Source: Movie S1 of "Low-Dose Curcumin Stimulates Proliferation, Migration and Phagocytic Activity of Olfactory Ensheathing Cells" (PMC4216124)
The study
The authors culture olfactory ensheathing cells (OECs, the glia of the olfactory system) from mice and test how low-dose curcumin (0.5 µM) affects their behaviour, including proliferation, migration, shape and phagocytosis.

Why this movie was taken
It is the untreated control (medium without curcumin) for live imaging of OECs with axonal debris; a companion movie shows curcumin treatment. Dissociated primary OECs come from the lamina propria of postnatal day 7 S100β-DsRed mice and express DsRed (red). Debris prepared from olfactory axons of OMP-ZsGreen mice carries ZsGreen (green) and was added to the medium; green overlapping red can look yellow. Single panel, fluorescence only. The printed clock is h:min and runs from 0:00 to 4:00. The frame interval is not stated for this movie; the methods give 3 min (confocal) or 10 min (epifluorescence), and the frame count fits 3 min. No scale bar in the frames.

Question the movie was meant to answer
In control medium, how do the shape and position of an OEC change over time, and what, if anything, happens between the cell and the axonal debris?

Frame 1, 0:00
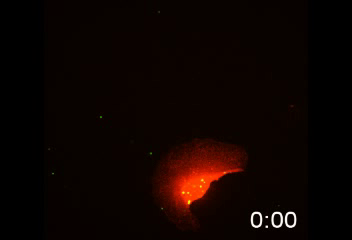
Olfactory ensheathing cells (OECs) are the glia that wrap olfactory axons. Olfactory neurons turn over throughout life, and OECs are known from other work to be the main cells that engulf the debris of dying axons (PMC8060502) and to pass engulfed material to lysosomes (PMC7642263). OECs are also motile: actin-driven protrusion spreads a thin lamella forward, while adhesion and contraction bring up the cell body. This control tests how one OEC, without curcumin, moves and handles ZsGreen-labelled axon fragments.

The cell already looks polarised for migration. DsRed is strong in the thick cell body, which probably holds the nucleus, and fades into a broad, thin, fan-shaped lamella. The opposite margin is concave with small scallops, drawn between two flanking extensions, as expected of a rear under tension. This shape predicts movement toward the convex side, but a single frame cannot show it.

About half a dozen or more ZsGreen puncta overlap the cell body, the largest near its rear edge. They are probably debris engulfed before recording began and gathered near the nucleus, though without depth information some could be stuck to the surface. Other fragments lie outside the body, including one just beyond the lamella and one over its lower flank, so the cell has targets within reach if it advances or spreads. Whether these float in the medium or rest on the substrate cannot be told yet.

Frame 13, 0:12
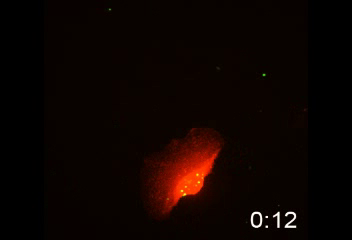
The OEC is crawling toward its convex side, as its shape predicted, and narrowing as it goes. The lamella gains ground on the front and lower side, probably by actin polymerisation, while both flanking extensions pull in and the deeply concave rear becomes straighter. The cell body and its puncta shift forward only slightly, so most of the change so far is at the margins. Adhesions at the flanks are probably releasing under myosin tension. By 0:09 the front is more irregular, suggesting uneven protrusion.

The ZsGreen fragment at the lower flank stays with the cell: the lamella spreads past it, and it moves inward toward the cell body. This suggests capture and inward transport, but uptake is unproven because it could still be on the surface. Most puncta over the body move together with it, consistent with attached or internalised debris.

Most outside fragments appear in new places at each time point, so they are drifting in the medium and only those that meet the cell and stay are candidates for capture.

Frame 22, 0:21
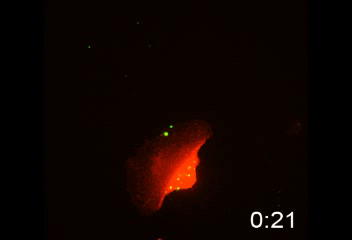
The OEC has moved from reshaping its margins to carrying its whole body forward. The lamella keeps advancing, and the nucleus-containing region and its puncta now follow by a clear step, mostly after 0:15. The scalloped rear smooths into taut arcs on either side of the bulging cell body, consistent with small adhesions letting go while tension pulls the rear in. Where that tension arises is open: in cultured rat OECs, active myosin II is higher in the leading front than in the soma or trailing process (PMC5498622). Brighter DsRed streaks near the front at 0:15 to 0:18 are probably ruffles, where the thin lamella folds up and thickens locally.

The flank fragment is now beside the body's puncta. In this interval the gap closes mainly because the body advances, whereas before 0:12 the fragment itself moved inward, so both movements bring debris to the body.

By 0:21 a large ZsGreen fragment sits at the upper front margin with a smaller one beside it. A similar large fragment was farther off at 0:15 and just outside the cell at 0:18, probably the same one. This looks like first contact; nothing yet shows attachment or engulfment.

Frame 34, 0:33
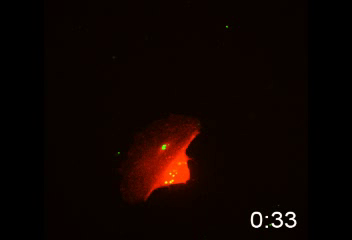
The OEC has captured the large fragment and is drawing it inward. From 0:21 to 0:33 the fragment travels from the front margin toward the cell body, while the lamella spreads past it and the body crawls forward to meet it. Because it moves rearward while the cell advances, drift or simple overrunning by the cell is unlikely. It is probably coupled through membrane receptors to rearward-flowing actin, or already internalised and carried along microtubules.

By 0:24 the smaller companion is no longer separate, and the large fragment looks lobed, so the two may have joined. At 0:33 DsRed is locally brighter around it, consistent with cytoplasm thickening into a phagocytic cup, though engulfment is still unproven.

The flanks and rear retract, leaving short spikes at the rear that are probably retraction fibres. The body's puncta rearrange and cluster, which favours vesicles moving inside the cell over debris fixed to its surface.

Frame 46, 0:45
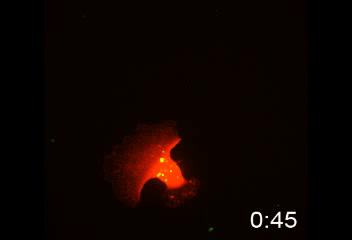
The OEC delivers the captured fragment to its body while a second leading edge opens at its rear. The fragment keeps moving inward as the body advances, and by 0:45 it sits among the older puncta, now more compact. This steady convergence strengthens the case for uptake and transport toward the nucleus, where lysosomes usually gather. Its stronger overlap with DsRed mostly reflects the thicker cytoplasm there, so it does not prove engulfment or digestion. The older puncta spread out and then regroup, as vesicles carried on microtubules would.

At 0:42 short processes at the lower rear corner broaden, and by 0:45 they form a thin, ruffled lamella. Rac-driven actin assembly has probably restarted there, so the spikes I called retraction fibres may partly have been new protrusions, at least at this corner. The upper flank extends briefly, then retracts, while the margin between the two lamellae bows deeply inward under tension. The front still gains ground, so the cell is now pulling in two directions and may turn.

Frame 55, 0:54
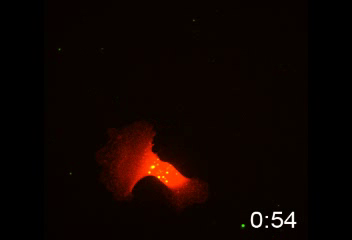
The OEC is now stretched between two opposing lamellae rather than turning. The rear lamella changes from a ruffled skirt into a broader, smoother sheet, while the original front stalls until about 0:51 and then advances again. The cell body lengthens into a thick band between them. Actin assembly and new adhesions probably anchor both ends, so myosin tension pulls along the band, and the concave margin beneath it widens as the lamellae separate. The upper flank extension gives way by 0:48, leaving only short spikes, and that side then straightens, as expected when a tethered adhesion releases.

The captured fragment moves deeper among the older puncta and changes outline, briefly lying against a smaller punctum at 0:48; this could be vesicle contact, but fusion cannot be shown. Also by 0:48, one older punctum leaves its cluster toward the front while its neighbours barely move, which favours individual vesicle transport inside the cell. ZsGreen persists, so there is no sign of degradation yet, and no new fragment is captured.

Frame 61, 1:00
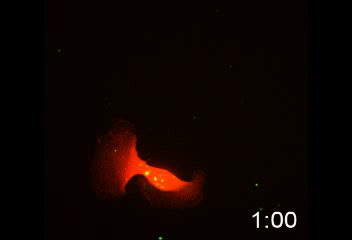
The OEC extends its second lamella along the lower side of its body, so the two ends now compete more evenly. At 0:57 this new edge carries curled DsRed-rich ruffles, probably folds where actin assembly outruns adhesion; by 1:00 it is a smoother, broader sheet filling part of the concave margin. The original lamella still edges forward, but its upper flank pulls in and the neck joining it to the body thins. Myosin tension between two anchored ends probably draws the neck out, and the thick body now bulges nearer the second lamella.

A new ZsGreen punctum appears over the original lamella at 0:57 and stays nearly in place, sharper at 1:00, while outside fragments shift widely. It has probably landed and stuck, though internalisation is not shown.

The captured fragment touches a smaller neighbour at 0:57 and the pair looks like one compact punctum by 1:00. Two other puncta also close up, consistent with phagosomes clustering or fusing, which overlap alone cannot separate.

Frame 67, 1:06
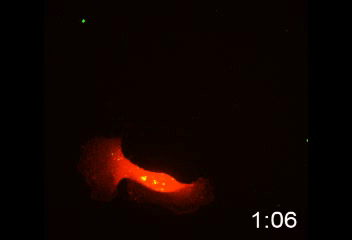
The OEC is stretching itself out: its two lamellae advance in opposite directions while the cell body between them stays nearly in place. The original front gains most of its ground after 1:03 as its upper flank keeps collapsing, and the neck behind it lengthens. The second lamella also extends outward and fills more of the concave margin. Actin-driven protrusion at both ends is probably balanced by adhesion and myosin tension, so neither end yet pulls the body along.

The punctum that landed on the original lamella barely moves, but it now lies near the neck because the front has spread past it. It is therefore being overrun more than transported. By 1:06 a second punctum lies beside it, perhaps an older one moved forward from the neck.

The captured fragment's cluster looks lobed again from 1:03, so the compact punctum at 1:00 was more likely close contact than complete fusion. ZsGreen persists, with no clear new capture.

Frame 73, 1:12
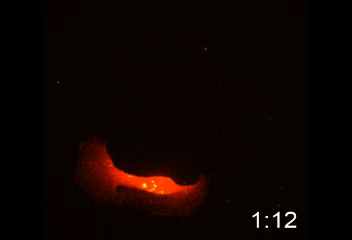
The OEC is merging its two competing lamellae into one broad sheet along its lower side. By 1:09 the notch between them is a small pocket, and by 1:12 only a shallow gap remains beside the neck. Actin-driven spreading is probably filling it from both sides. The opposite side is pulling in: the front's upper flank collapses further, leaving a long, taut arc from lamella to body. The second lamella's outer end also draws back, and the body shifts slightly toward the lower side. The cell may therefore be starting to reorient sideways.

The puncta near the neck are displaced along with the retracting upper margin. This suggests coupling to the cell, not simple overrunning as I proposed, though uptake remains unproven.

A bright ZsGreen punctum appears at the body's lower edge at 1:09. By 1:12 it is no longer distinct there, and smaller puncta lie nearby, so it could have moved inward or drifted away. The captured fragment looks more compact again, but its ZsGreen persists.

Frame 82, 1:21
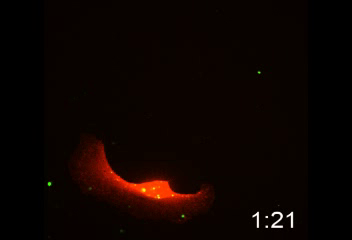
The OEC has resolved its tug-of-war by turning sideways: by 1:15 the last gap closes and the two lamellae become one continuous, crescent-shaped leading edge along the lower side. With protrusion now mostly on one face, the body and its puncta shift modestly that way, supporting the reorientation I suspected. Rac-driven actin assembly has probably spread along the joined edge, where a DsRed-rich ruffle appears at 1:15. Both ends still extend outward, including the second lamella's end that had drawn back. The opposite margin becomes a smooth, taut arc, and one corner of the body sharpens by 1:18, probably held by a trailing adhesion as myosin tension pulls the margin in.

A new ZsGreen fragment meets the lower leading edge at 1:18. At 1:21 it is still there, more compact, with lamella around it, so it has probably stuck, but uptake is not shown. Inside the body's outline, the central puncta disperse and two pair up near its lower edge, while the captured fragment keeps its ZsGreen.

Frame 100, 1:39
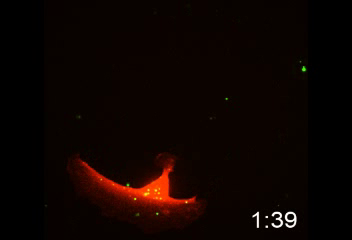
The OEC opens a third protrusion opposite its joined leading edge, while that edge advances mainly after 1:33 and the body stays almost in place. The body's sharp corner, which I attributed to a trailing adhesion, instead sprouts a curl at 1:24 that spreads into a thin fan by 1:33. Local Rac-driven actin assembly probably resumed there. The fan then shrinks and its neck lengthens, drawing the body into a peak, as expected if the fan still grips the substrate while tension pulls the other way. The crescent's upper tip draws back, and its other end follows after 1:30.

Debris capture quickens. One ZsGreen punctum appears over the lower lamella at 1:24 and reaches the body's edge by about 1:33, while another travels inward through the original lamella. The margin beside each roughly holds its place as they move, so the puncta are not simply being overrun or dragged by a retracting edge; actin rearward flow or vesicle transport would explain this. A third holds its place on the lower lamella from 1:33. The fragment I thought had stuck at 1:21 is still there at 1:24 but absent by 1:27, so it probably detached. The body's puncta spread apart, and the first large captured fragment looks lobed; persistent ZsGreen gives no sign of degradation.

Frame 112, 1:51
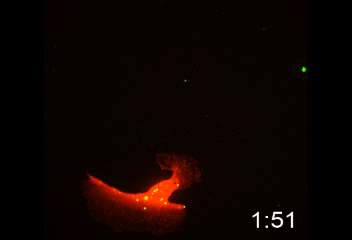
The OEC shifts its protrusive effort to the third protrusion, which I had described as shrinking. The small fan unfurls down one side of its neck by 1:45, carries curled DsRed-rich ruffles at 1:48, and becomes a broad sheet by 1:51. Both ends of the crescent draw back, mostly after 1:45, and its lower edge no longer advances steadily. The neck thickens and the body stretches toward the fan, so new adhesions there probably bear traction and polarity may be reversing.

A ring-like ruffle at the fan's base at 1:48 is followed by small DsRed-excluding spots there at 1:51. These could be macropinosomes, fluid-filled vacuoles formed when ruffles close.

The ZsGreen punctum holding on the lower lamella moves steadily toward the body, another likely capture, while one at the crescent's end retracts with it. Another punctum reaches the fan's base. Two other contacts fail: the blurry fragment over the lamella and a brighter one touching the taut upper margin, both present at 1:39, are gone by 1:42, probably drifting off. The first large captured fragment looks compact again, still retaining ZsGreen.

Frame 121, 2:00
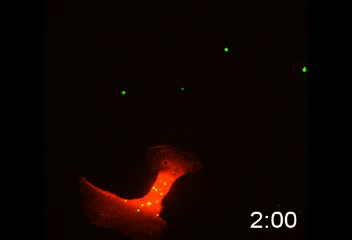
The OEC commits more of its body to the third protrusion, so the polarity reversal I suspected gains support. DsRed-rich cytoplasm fills the thin neck, turning it into a straight, thick column by 1:57, while the fan rounds out and advances, carrying a line-like edge ruffle at 2:00. The crescent's end below the fan collapses toward the body, its adhesions probably giving way to myosin tension. The opposite end still holds and even extends slightly, so the cell is stretched rather than freely crawling.

A curled ruffle on the fan at 1:54 is followed by a DsRed-rimmed, DsRed-free ring that persists to 2:00. This is probably a macropinosome, and it contains no visible ZsGreen.

One punctum retreats with the collapsing end, and another moves steadily along the taut margin toward the body, so both are coupled to the cell. The lower-lamella punctum mostly shifts sideways, weakening my inward-transport reading. Two body puncta merge visually at 1:54 but separate by 2:00, so they had not fused. The largest stays behind near the column's base, its ZsGreen retained.

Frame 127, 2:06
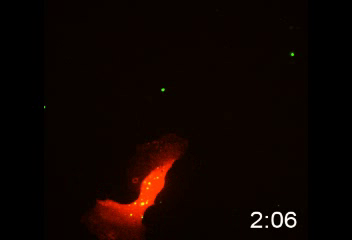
The OEC gives up ground at the crescent's far end while widening the third protrusion, which strengthens the case for polarity reversal. That end, which had been holding, edges inward by 2:03 and retracts more by 2:06, its pointed tip becoming blunt and thicker, as expected when adhesions yield to myosin tension. The lower lamella nevertheless still spreads outward, so the cell remains pulled both ways.

Actin-driven spreading carries the fan down one side of the column, starting as a rounded lobe with a ruffled edge at 2:03, while its other side draws into a taut margin. DsRed-rich cytoplasm advances into the fan, and the column bulges midway, perhaps as the cell body shifts forward.

A small DsRed-free spot at the column's tip at 2:03 is probably the earlier ring moving inward and shrinking, supporting a macropinosome. A new DsRed-rimmed ring in the fan at 2:06 may be another.

The punctum on the taut margin joins those near the column's base, where the largest keeps its ZsGreen. No new capture is clear.

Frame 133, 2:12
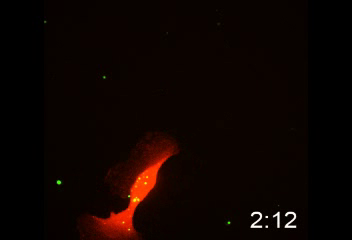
The OEC now holds its body on the fan side, which strengthens the case for polarity reversal. A narrow neck forms between the DsRed-rich bulge and the old crescent, mostly by 2:09, as the crescent's upper margin drops away and its flank thins to short spikes. Myosin tension is probably drawing cytoplasm out of the junction while the crescent's remaining adhesions still hold. The fan spreads mainly sideways as its opposite flank pulls in, and the body shifts modestly the same way, so this is partly a turn.

The largest ZsGreen punctum and its neighbours end up on the body side of the neck, correcting my view that it was being left behind; two others withdraw with the crescent. The taut-margin punctum stays at the very edge, now clear of thick cytoplasm, so it may be surface-bound.

The fan's ring is gone by 2:09, leaving a fold nearby, so it may have been a transient ruffle instead of a macropinosome.

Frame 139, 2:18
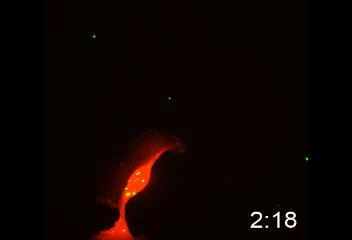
The OEC pulls its body farther from the old crescent, stretching the neck between them into a longer, thinner strand by 2:18. The body moves toward the fan while the crescent's upper margin and ZsGreen puncta move the opposite way, so the crescent is not simply being reeled in as a passive tail. Adhesions there probably still hold, and part of it may be crawling away, although much of it now lies beyond the field.

Actin-driven spreading extends the fan along the body toward the neck, with curled ruffles at its lower corner at 2:15 giving way to a broader skirt. A small lobe sprouts beyond its tip by 2:18.

The edge punctum now overlaps the body's DsRed margin, weakening my surface-bound reading, but the body also shifted over it. A faint ZsGreen punctum lies at nearly the same place over the fan at 2:15 and 2:18 while free fragments scatter; two time points are too few to show that it has stuck. Two body puncta draw close yet remain distinct, and the largest keeps its ZsGreen.

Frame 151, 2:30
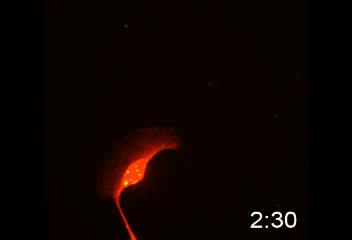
The OEC has settled into a single broad leading edge with a long tether behind it, completing the polarity reversal in the visible part of the cell. By 2:21 the fan and its skirt form one smooth lamella along the whole body, with the opposite margin a taut arc. Actin-driven protrusion is probably confined to the convex face, with myosin tension along the concave one. The body shifts modestly toward the lamella and becomes more compact. After 2:24 the part of the lamella beside the tether draws back again, so even this settled front is not stable along its length.

The neck thins quickly until 2:24 and then more slowly, becoming a long, straight strand by 2:30. The old crescent's visible end and its ZsGreen punctum keep moving away until they leave the field, so distant adhesions or active crawling probably pull on it, though its far end is out of view.

The two close body puncta have separated by 2:21, so they had not fused, and the largest stays near the neck with its ZsGreen retained. The faint punctum over the fan does not hold its place, and no new capture is clear.

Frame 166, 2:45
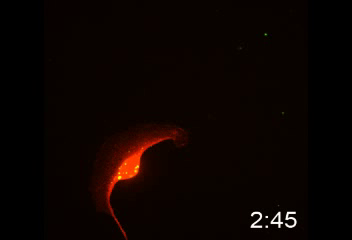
The OEC now crawls as a long crescent, spreading sideways more than it advances. Its lamella extends down beside the tether from 2:33, reaching farthest at 2:42 before drawing back by 2:45, and it spreads outward at the opposite end after 2:42, while the front gains only modest ground. The side lamella that drew back earlier has thus pushed out again, so protrusion there seems to come in pulses. The body follows by a small step toward the lamella, and the concave margin follows too, so that arm narrows. Actin-driven protrusion along the convex face, with myosin tension along the rear arc, would explain this shape. At 2:45 the far end curls, probably a fresh ruffle.

The tether gets thinner and swings along with the cell but does not break, so it is still anchored outside the field.

From 2:33, tiny ZsGreen-bearing puncta line the concave arm; by 2:45 the visible ones lie closer to the body, consistent with inward vesicle transport, though individual tracks are uncertain. Several body puncta gather at its rear margin without clearly fusing, while the largest stays near the tether, its ZsGreen retained. A free fragment passing close behind the arm at 2:42 is gone by 2:45; it probably drifted away, although a faint new punctum over the lamella leaves its fate uncertain.

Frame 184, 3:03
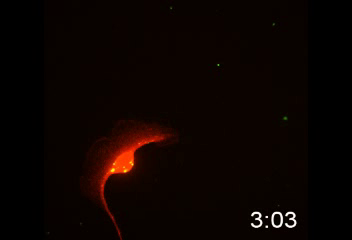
The OEC moves as a coordinated migrating cell, its lamella, body and rear margin all stepping toward the convex side, while both ends of the crescent pulse. The lamella beside the tether draws back to a minimum at 2:51, pushes out again by 2:57 and withdraws by 3:03. The far arm reaches its greatest length by 2:51, then its curl collapses and the arm shortens to a blunt end by 3:00 before a thin new fold appears at its tip at 3:03. These short cycles suggest ruffles that probably fail to form lasting adhesions. By 3:03 a notch divides the leading edge into two lobes, suggesting locally uneven actin protrusion. The tether shifts sideways with the cell without breaking, so its distant anchorage probably still holds.

Debris contact does not guarantee capture. A large ZsGreen fragment at the leading edge at 2:51 is gone from there by 2:54, fragments overlying the lamella at 2:54 are gone by 2:57, and the faint punctum seen at 2:45 also did not persist. A small punctum separates from the largest toward the tether, then rejoins it by 2:57, consistent with reversible vesicle transport. The arm's tiny puncta stay about the same distance from the body, weakening my inward-transport reading. The largest still retains ZsGreen.

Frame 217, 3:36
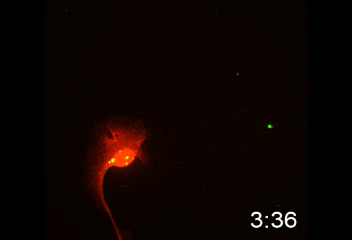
The OEC stops crawling as a crescent and gathers its lamella into a compact fan around a body that advances only about a sixth of its own length. The far arm makes one more curled ruffle at 3:06 to 3:12, then shortens quickly, mostly after 3:12, leaving only short, pointed processes beside the body by 3:36. Its adhesions probably failed under tension. The tether side holds and thickens near the body, with brief lamellae sprouting along it.

The notch in the leading edge becomes a slit by 3:18, and the two lobes spread past it. The slit stays in one place on the substrate, as expected where the sheet fails to spread or adhere. A second, round DsRed-free gap behaves differently: it follows a curled ruffle at 3:21, has a DsRed-rich rim by 3:24 to 3:27, and then drifts toward the body. This favours a macropinosome carried inward, with no visible ZsGreen inside.

The arm's tiny ZsGreen puncta come in with its collapse. A fragment touches the tether's lamella at 3:12 and a large one touches the lamella's edge at 3:21, but neither is there at the next time point, and faint puncta on the tether form no steady inward track, so no capture is shown. By 3:18 a small punctum again separates from the largest toward the tether and stays apart for some time. Two rear puncta close up at 3:30 but separate by 3:33, so they had not fused. The largest retains ZsGreen, with no sign of degradation.

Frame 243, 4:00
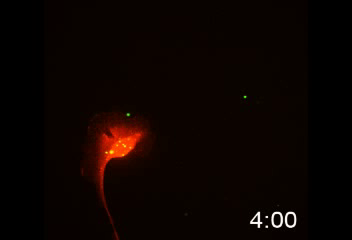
The OEC brings its body forward into the fan, while the leading margin gains little ground. The fan resists further advance, perhaps because protrusion at its edge is offset by retraction, as contraction brings up the body and its puncta. The pointed processes beside the body are replaced by lamella at 3:39; that flank then tapers into an arm, longest around 3:48 to 3:54, which shortens while a curled ruffle appears at 3:57. The tether persists, thinner in its lower part.

The round DsRed-free gap keeps moving inward, shrinks and is gone by about 3:45, as a macropinosome would, whereas the slit stays fixed while the body approaches, which favours a local adhesion or spreading failure.

From 3:39 the body's clustered ZsGreen puncta spread into several smaller ones, by separation or fission. The largest's neighbour moves away, then nears it again. A fragment at the arm's tip at 3:54 is gone by 3:57, another failed contact, and one touches the fan's edge at 4:00, too late to show uptake. ZsGreen still persists, with no trend in the largest punctum's brightness after its capture. This is unsurprising, because in other work necrotic material took about a day to peak in the acidic compartments of OECs (PMC7642263): this cell gathers and redistributes debris, but degradation is not shown within four hours.

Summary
An OEC moves by balancing actin-driven protrusion, adhesion and myosin tension; these machineries are inferred because only DsRed and ZsGreen are imaged. The cell first crawled toward its convex lamella (0:00 to 0:33). A second lamella opened at its rear (0:42 to 0:45) and stretched the body between two fronts (0:54 to 1:06), until both joined into one crescent by 1:15. A third protrusion sprouted opposite at 1:24, became a broad fan by 1:51 and drew the body toward it. The old crescent separated across a narrow neck (2:09 to 2:24), which became a tether running out of the field. The cell then crawled as a long crescent until 3:03, its side lamella pulsing, lost its far arm by 3:36, and pulled its body into a compact fan by 4:00. Meanwhile it captured some axonal fragments, lost others, and rearranged ZsGreen puncta near its body. The body ended roughly two body lengths from its start; its path was about 1.6 times longer, with near-pauses at 1:21 to 1:51 and 3:03 to 3:36.

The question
The movie answers this partly. Shape and position are clear: in control medium this OEC repeatedly remodels and repolarises (0:00, 0:54, 1:39, 2:18, 4:00), so its net movement is modest. Debris capture is well supported: a large fragment reaches the front at 0:21, moves inward against lamellar advance, and joins the body's puncta by 0:45. More puncta move inward at 1:24 to 1:39. Contact often fails: fragments touching the cell at 1:39, 2:51, 2:54, 3:21 and 3:54 are gone from there three minutes later. Engulfment is likely but unproven without depth information. The largest punctum shows no brightness trend from 0:45 to 4:00, but this shows neither digestion nor its absence: necrotic material took about a day to peak in OEC acidic compartments elsewhere (PMC7642263), and ZsGreen is unusually stable (PMC9384993). One cell cannot establish typical behaviour or any curcumin effect.

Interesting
1. The old crescent moves away from the body carrying a ZsGreen punctum (2:12 to 2:21, before it leaves view). The cell may hold two self-propelled lamellar domains and divide its debris between them. Confidence is moderate, because the far end is out of view. A wider field, a nuclear label and laser cutting of the tether would test this and exclude a hidden second cell.

2. New fronts arise at tense rear sites: the rear corner (0:42) and a body corner (1:24). Through 2:00 the cell's visible area stays within about 7% of its mean, so each new front grows as another withdraws, perhaps sharing limited membrane or actin. Local loss of tension might permit Rac activation there; in cultured rat OECs, blocking myosin II at the leading front collapsed it and turned the trailing tail into a new front (PMC5498622). Confidence is high in the events, low in the cause. Rac and RhoA biosensors, with local myosin inhibition, would test it.

3. Puncta meet and separate repeatedly (1:54 to 2:00, 3:30 to 3:33), so phagosomes may cluster without fusing. Confidence is moderate, because projection can mimic contact. Confocal stacks with LAMP1 and a pH-sensitive debris label would test fusion and maturation.

